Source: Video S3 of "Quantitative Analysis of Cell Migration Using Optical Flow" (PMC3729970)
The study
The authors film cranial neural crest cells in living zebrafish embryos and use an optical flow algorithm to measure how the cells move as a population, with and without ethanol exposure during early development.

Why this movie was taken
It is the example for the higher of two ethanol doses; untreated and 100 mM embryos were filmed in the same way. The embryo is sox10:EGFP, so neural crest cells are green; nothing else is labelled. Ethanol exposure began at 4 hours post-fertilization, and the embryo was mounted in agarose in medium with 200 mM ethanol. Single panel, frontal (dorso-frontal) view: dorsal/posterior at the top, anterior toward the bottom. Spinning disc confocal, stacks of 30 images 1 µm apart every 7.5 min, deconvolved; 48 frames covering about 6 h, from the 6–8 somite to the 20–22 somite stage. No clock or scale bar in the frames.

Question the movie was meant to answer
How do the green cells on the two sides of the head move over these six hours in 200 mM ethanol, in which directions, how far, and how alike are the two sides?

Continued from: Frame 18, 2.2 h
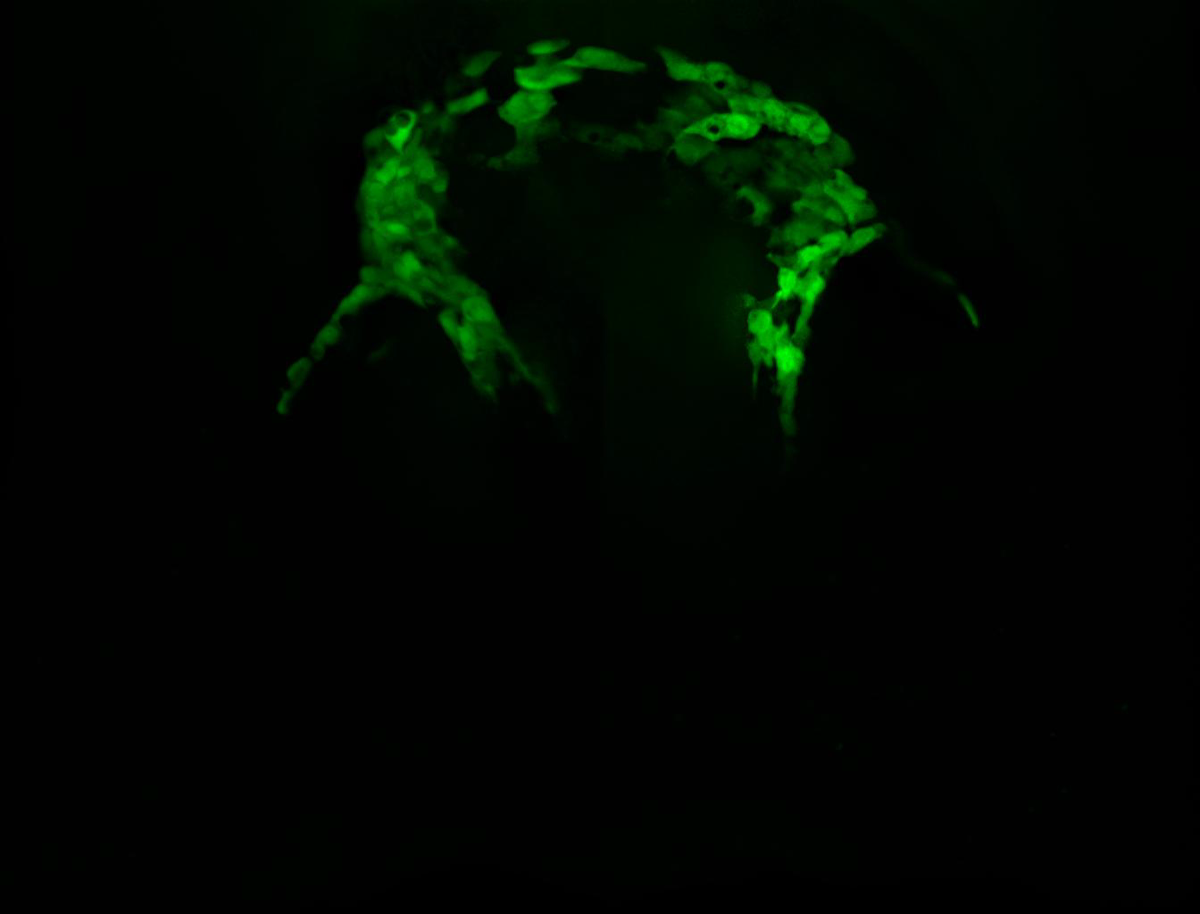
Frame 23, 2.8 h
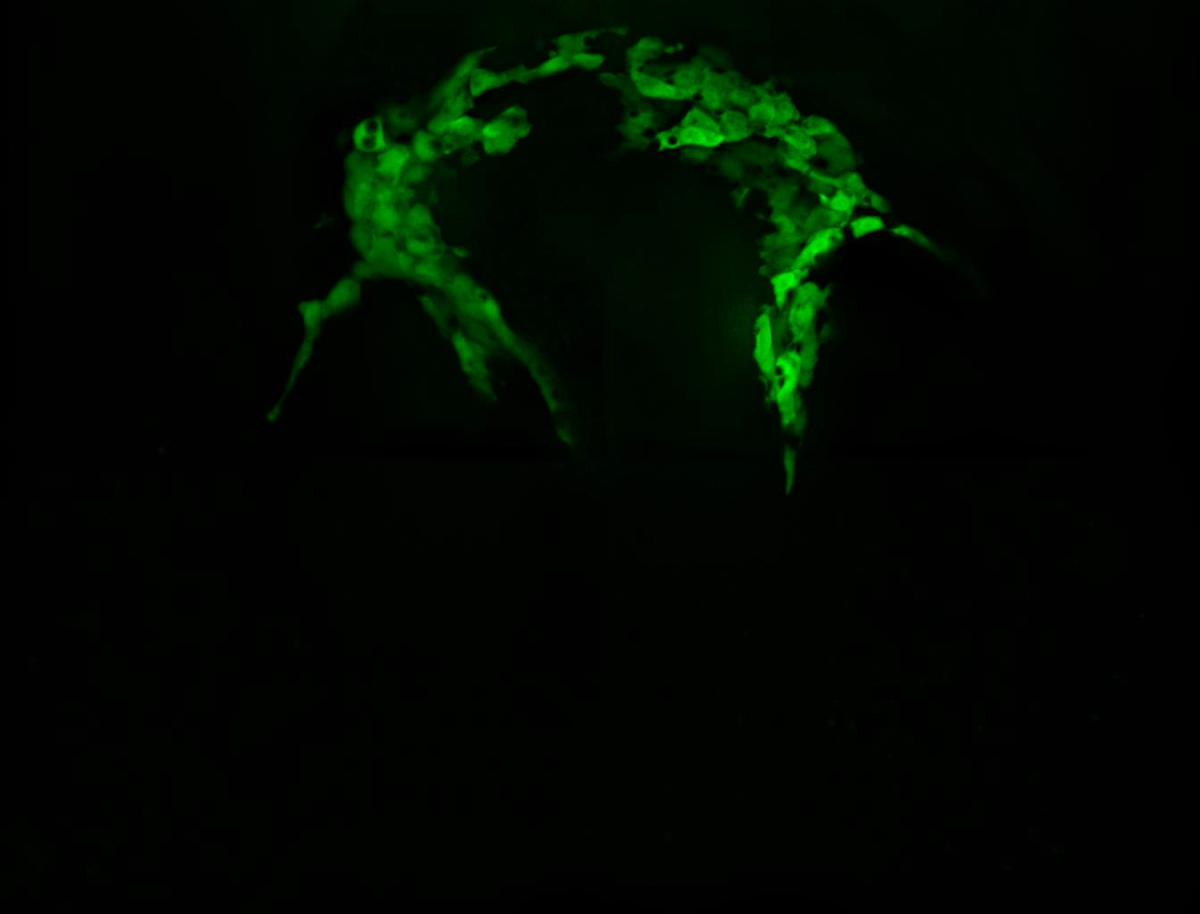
The crest advances mainly along the medial flank of each presumed optic vesicle, while both lateral routes gain little. The left medial limb lengthens by about two cell widths, and its leader now has only a faint link behind it, so it may be pulling ahead of its neighbours. Its two prongs draw together around dark spaces that change position within the hour, some probably just gaps between cells. On the right, the inner neighbour keeps the lead and gains about a cell width as the outer one stalls.

The right lateral beads become thicker cells behind one long, thin process. On the left, cells move from the main group into the base of the lateral chain as its far tip fades, so that route is being resupplied rather than abandoned.

The bridge cells rejoin the right group, closing the earlier gap, and the deeper midline links vanish. A left cell carrying a persistent dark space moves toward the midline, so not all the bridge movement is sorting to each cell's nearer side; slight head roll could contribute.

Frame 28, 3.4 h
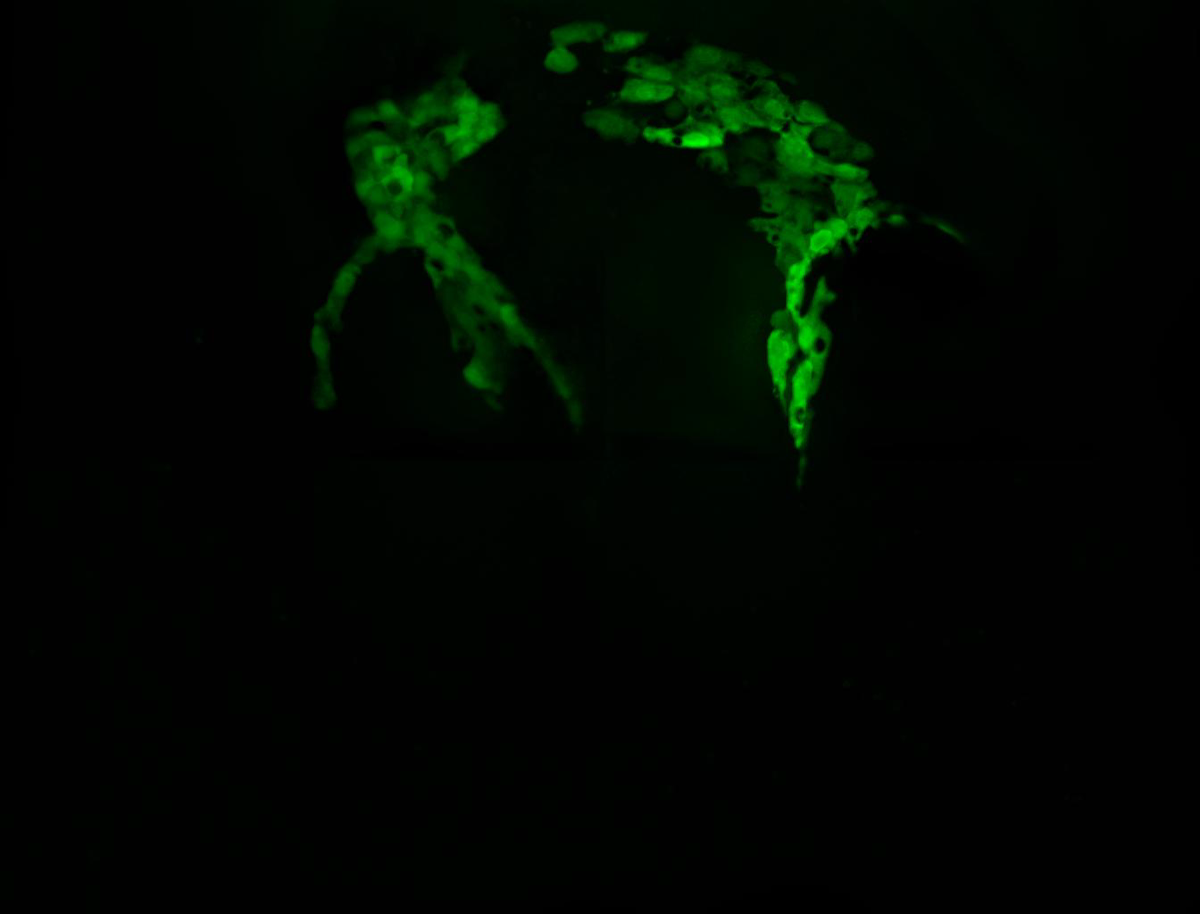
The arch of crest separates at the midline and anterior progress stalls. The strand joining the bridge to the embryo's right group breaks early in the interval. The cells on one side of the break draw into a compact right-hand cluster, while the others stay with the left group. Sorting and pulling apart probably both contribute. This reverses the bridge's brief rejoining with the right group.

Neither medial limb gains ground; both tips drop back by nearly a cell width. The right group also slips posteriorly by more than half a cell width, so tissue shift or head roll may offset crawling there, while on the left the leader's process itself fades and shortens. On the right, the lateral tip exchanges its thin process for a thicker end and the chain swings about two cell widths toward the midline, too far for roll alone to explain when the other limbs barely move. The left lateral chain shrinks to dim fragments, so its apparent resupply was not sustained.

The left medial limb loosens into distinct cells, one around a sharp round dark space like the one seen in the same limb just before this interval. Similar spaces are now clearer on the right too, though their contents and any link to ethanol remain unknown.

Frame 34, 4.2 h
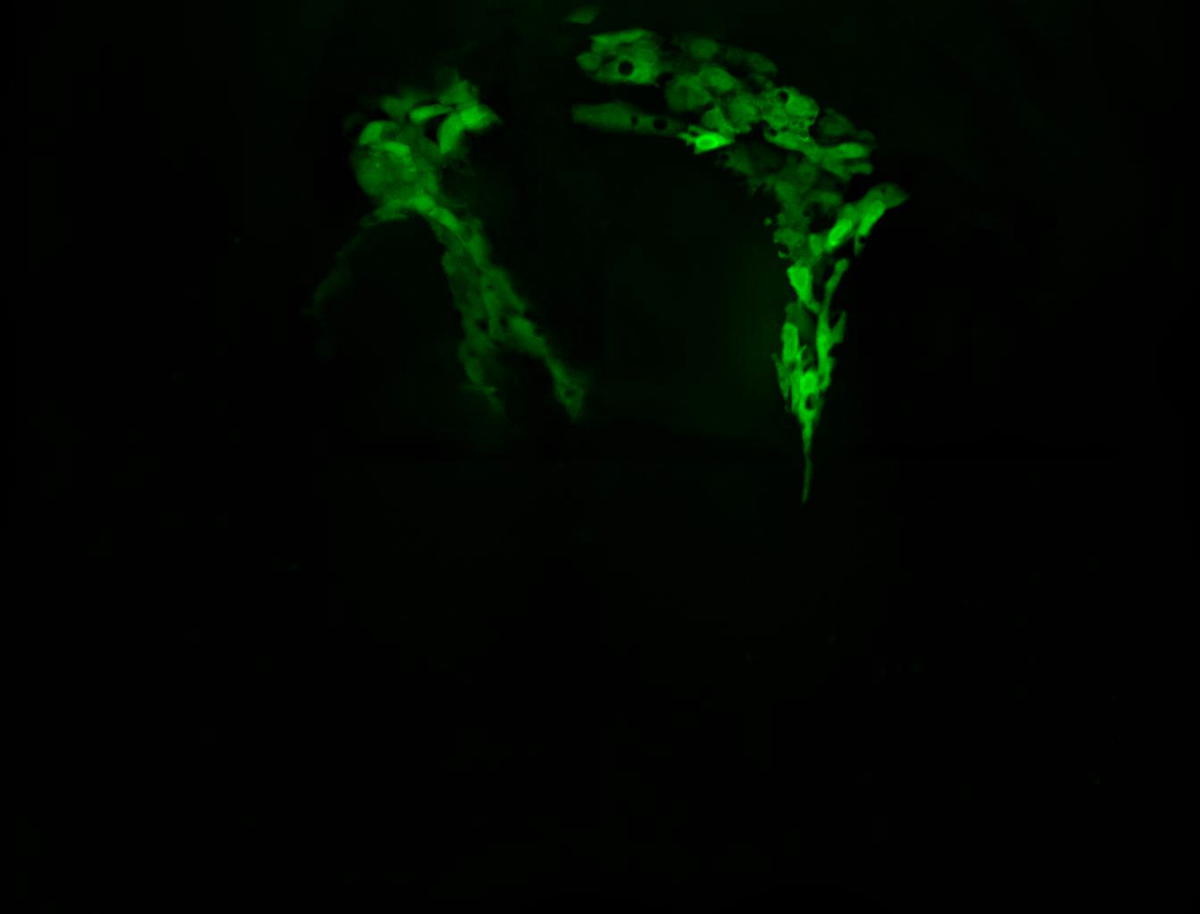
The medial limbs now rearrange more than they advance, while both lateral routes lose their leading cells from view. The right lateral chain dims from its tip until only a faint stretch remains, and the last fragments of the left one vanish by about 3.8 h. Similar losses on both sides suggest cells curving deeper around the presumed eyes, beyond the 30 µm imaged, though death or dimming remains possible. The left route is then refilled: two bright cells elongate outward from the main group, so the earlier failed resupply was not final.

The left medial limb gains about a cell width, almost all of it as a slender process that its leader pushes forward while the cells behind narrow and part. On the right, both medial prongs stall and loosen; the inner tip widens around a dark space.

Bridge cells draw into the left group, widening the midline gap, and the posterior crest, most clearly the bridge and the right group, slips posteriorly by about half a cell width. The limbs are therefore being stretched between their tips and a receding base. Behind the left limb, cells become bubbly, then ragged with a small detached piece, consistent with blebbing or dying cells but not proof of either.

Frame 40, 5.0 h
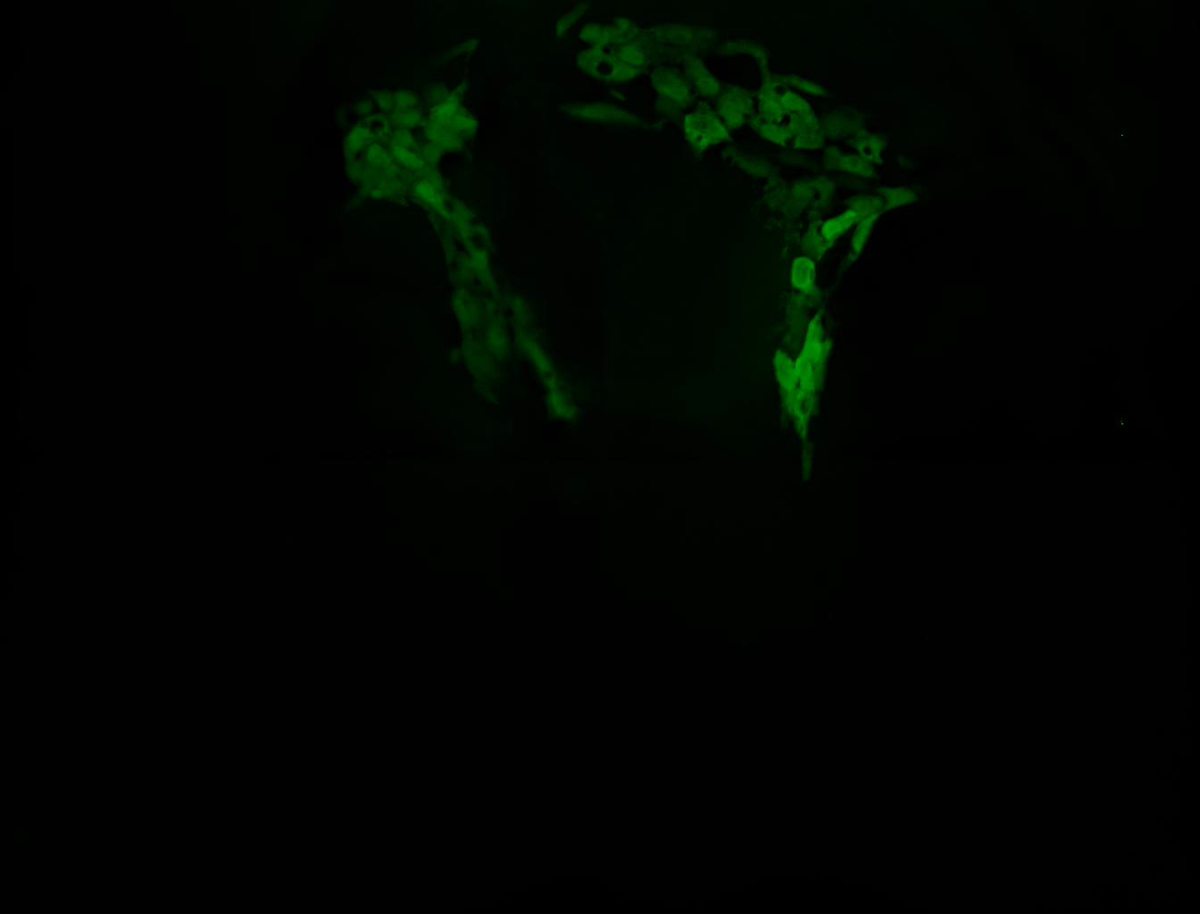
The migration has largely stalled, and the crest now consolidates into compact clusters instead of extending. At the front of the left medial limb, separate cells draw together into a solid arrowhead, while the leader's process shortens by about a cell width and becomes thicker and blunter; cell-cell adhesion and contraction probably outweigh forward traction. Just behind, a bright cell rounds into a smooth oval by about 4.6 h and stays so. It could be entering mitosis or detaching to die, but neither division nor fragmentation follows. The ragged cells behind it thin out.

On the right, neither medial tip advances; the inner prong becomes a slender chain parting from its neighbours, and the main group rounds up around more dark spaces. Its lateral chain vanishes, whereas cells at the base of the left lateral route sharpen into outward-pointing spindles, so the left still tries that path.

Bridge cells shift slightly posteriorly and loosen, and one becomes an isolated spindle, its dark spaces gone. The final abrupt dimming affects every cell, so it is probably optical and not loss of sox10 activity.

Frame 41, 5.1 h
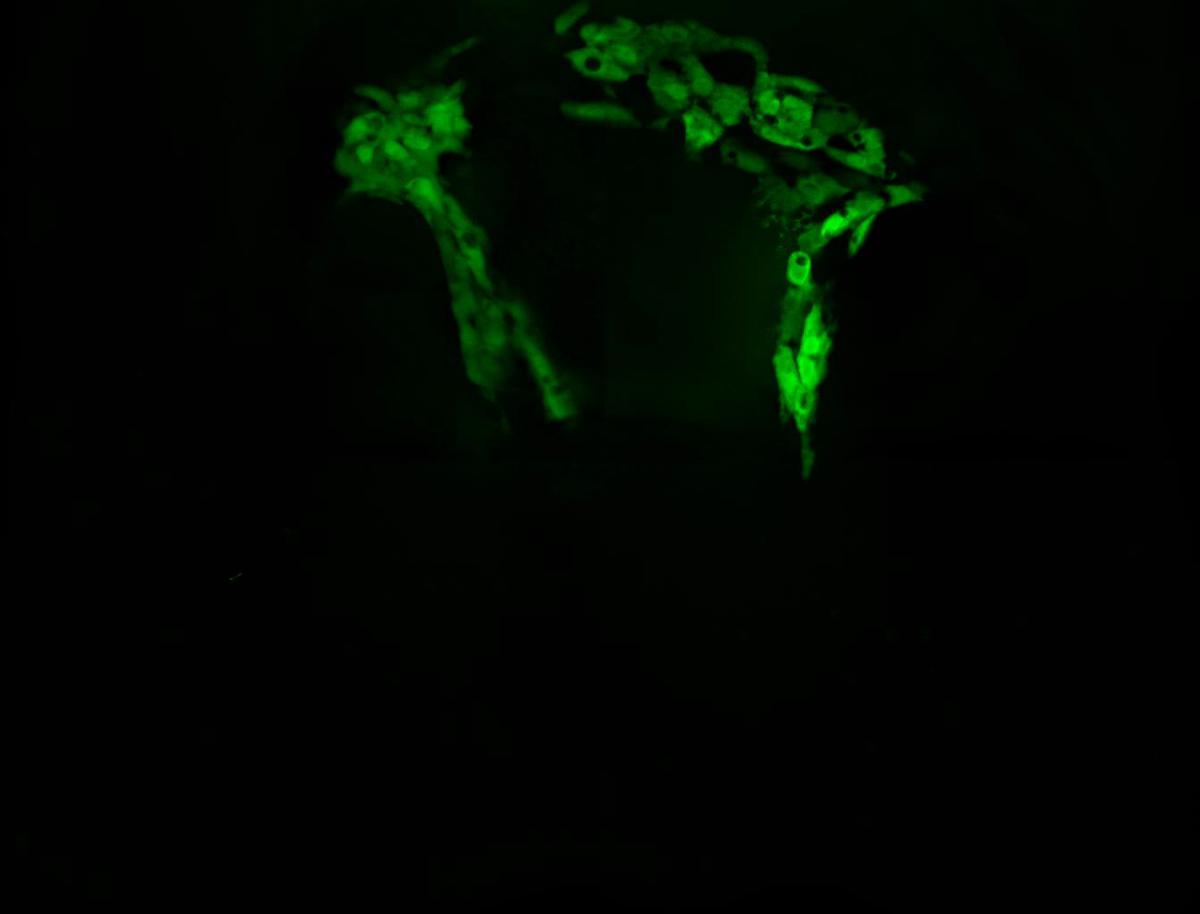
The leading crest remains stalled over these few minutes. On the left, the leader's process ends where it did before, and the inner right tip holds its place too. EGFP brightness recovers in every cell at once, supporting the earlier reading that the dimming was optical.

The smooth oval cell behind the left arrowhead now has a sharp, round dark space at its posterior end. It still has not divided, so mitosis becomes less likely; a swelling vacuole or engulfed debris would fit, and the cell may be stressed or dying. Just behind it, the ragged cells' medial edge now looks like a spray of small EGFP-filled beads and threads. This strengthens the case for local fragmentation or shed membrane, although better brightness also reveals faint pieces and death remains unproven.

At the base of the left lateral route, one spindle loses its thin trailing link toward the medial limb and shortens, probably by retraction. In the left main group, a thin curved cell partly encloses rounded neighbours, but engulfment cannot be established.

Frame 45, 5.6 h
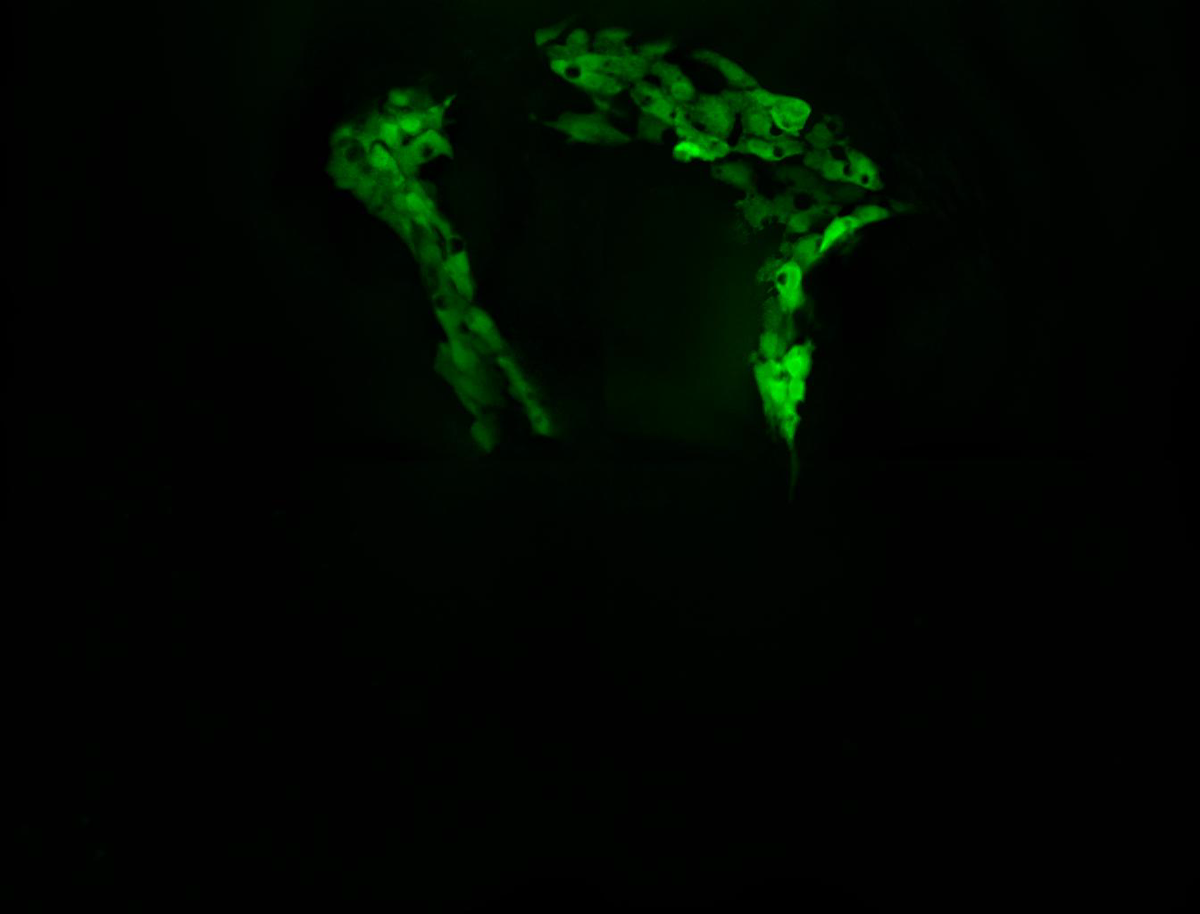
The crest as a whole moves, so its apparent forward progress says little about crawling. In the last few minutes every group, posterior crest and limbs alike, jumps anteriorly by about half a cell width and shifts a little toward the embryo's right, faster than anything in the preceding hours. So abrupt and shared a movement suggests the embryo or the imaged field shifted. It also probably changes which cells lie in view.

Beyond this shift, local gains are small. On the right, a faint cell already lying ahead of the outer prong brightens and joins its tip, so the limb looks nearly two cell widths longer mainly because that cell becomes connected or comes into view. The rounded main group also stretches into the base of this limb, as if cells were feeding forward, though a change of viewing angle could help. The left arrowhead barely advances on its own, its leader's process becoming longer and finer.

The oval cell opens into a cup around its dark space, briefly looks like a solid wedge, then curves around a dark space again. It neither divides nor fragments, weakening the earlier suggestion that it was dying. The nearby beads largely vanish by 5.4 h, through clearance or a depth change, leaving ragged cells behind. The left lateral route still fails to lengthen: its outer tip dims to a fine process and one spindle disappears.

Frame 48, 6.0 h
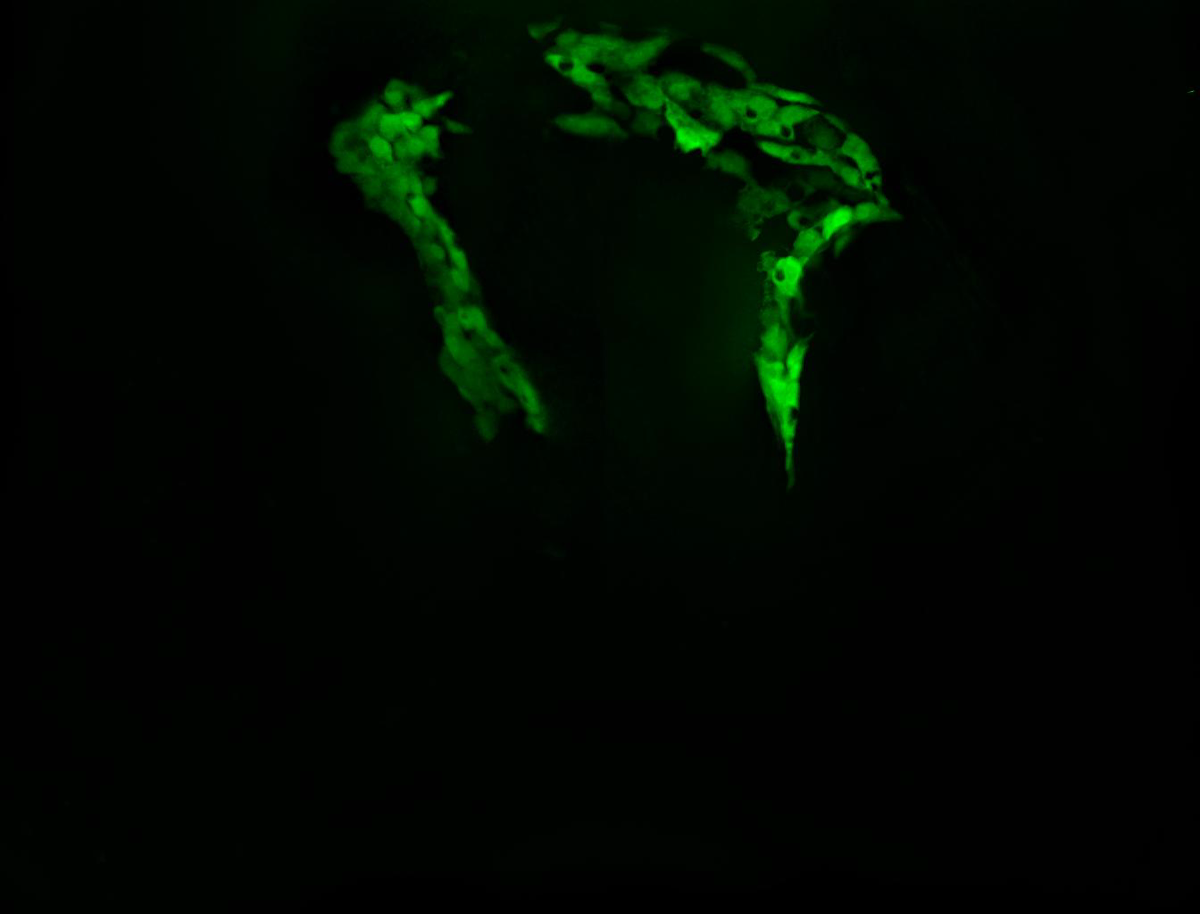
The crest ends the six hours reshaping more than advancing. On the embryo's left, the leader's fine process disappears by 5.7 h, then returns almost to its former reach as the arrowhead narrows and tapers; either protrusion recovers quickly without net gain, or the tip briefly left the imaged depth after the recent shift. On the right, the medial tips also hold or slip slightly back, partly with the whole crest as it settles, while the two prongs draw together, probably through renewed cell contact.

In the left main group, a rounded bright cell is replaced by two small round cells side by side, which then flatten; this is probably a division, though neighbours separating would look similar. Behind the arrowhead, the cupped bright cell stays intact around its round dark space, while a dim cell beside it shrinks to ragged pieces, favouring local fragmentation or death.

The left medial limb ends nearly two cell widths further anteriorly than the right, about half of that being its thin process, while the left lateral route stays short and the right one remains out of view. In the study's untreated example, both medial streams go more than twice as far in the same time. One embryo per condition points to slowed migration under ethanol but cannot prove it.

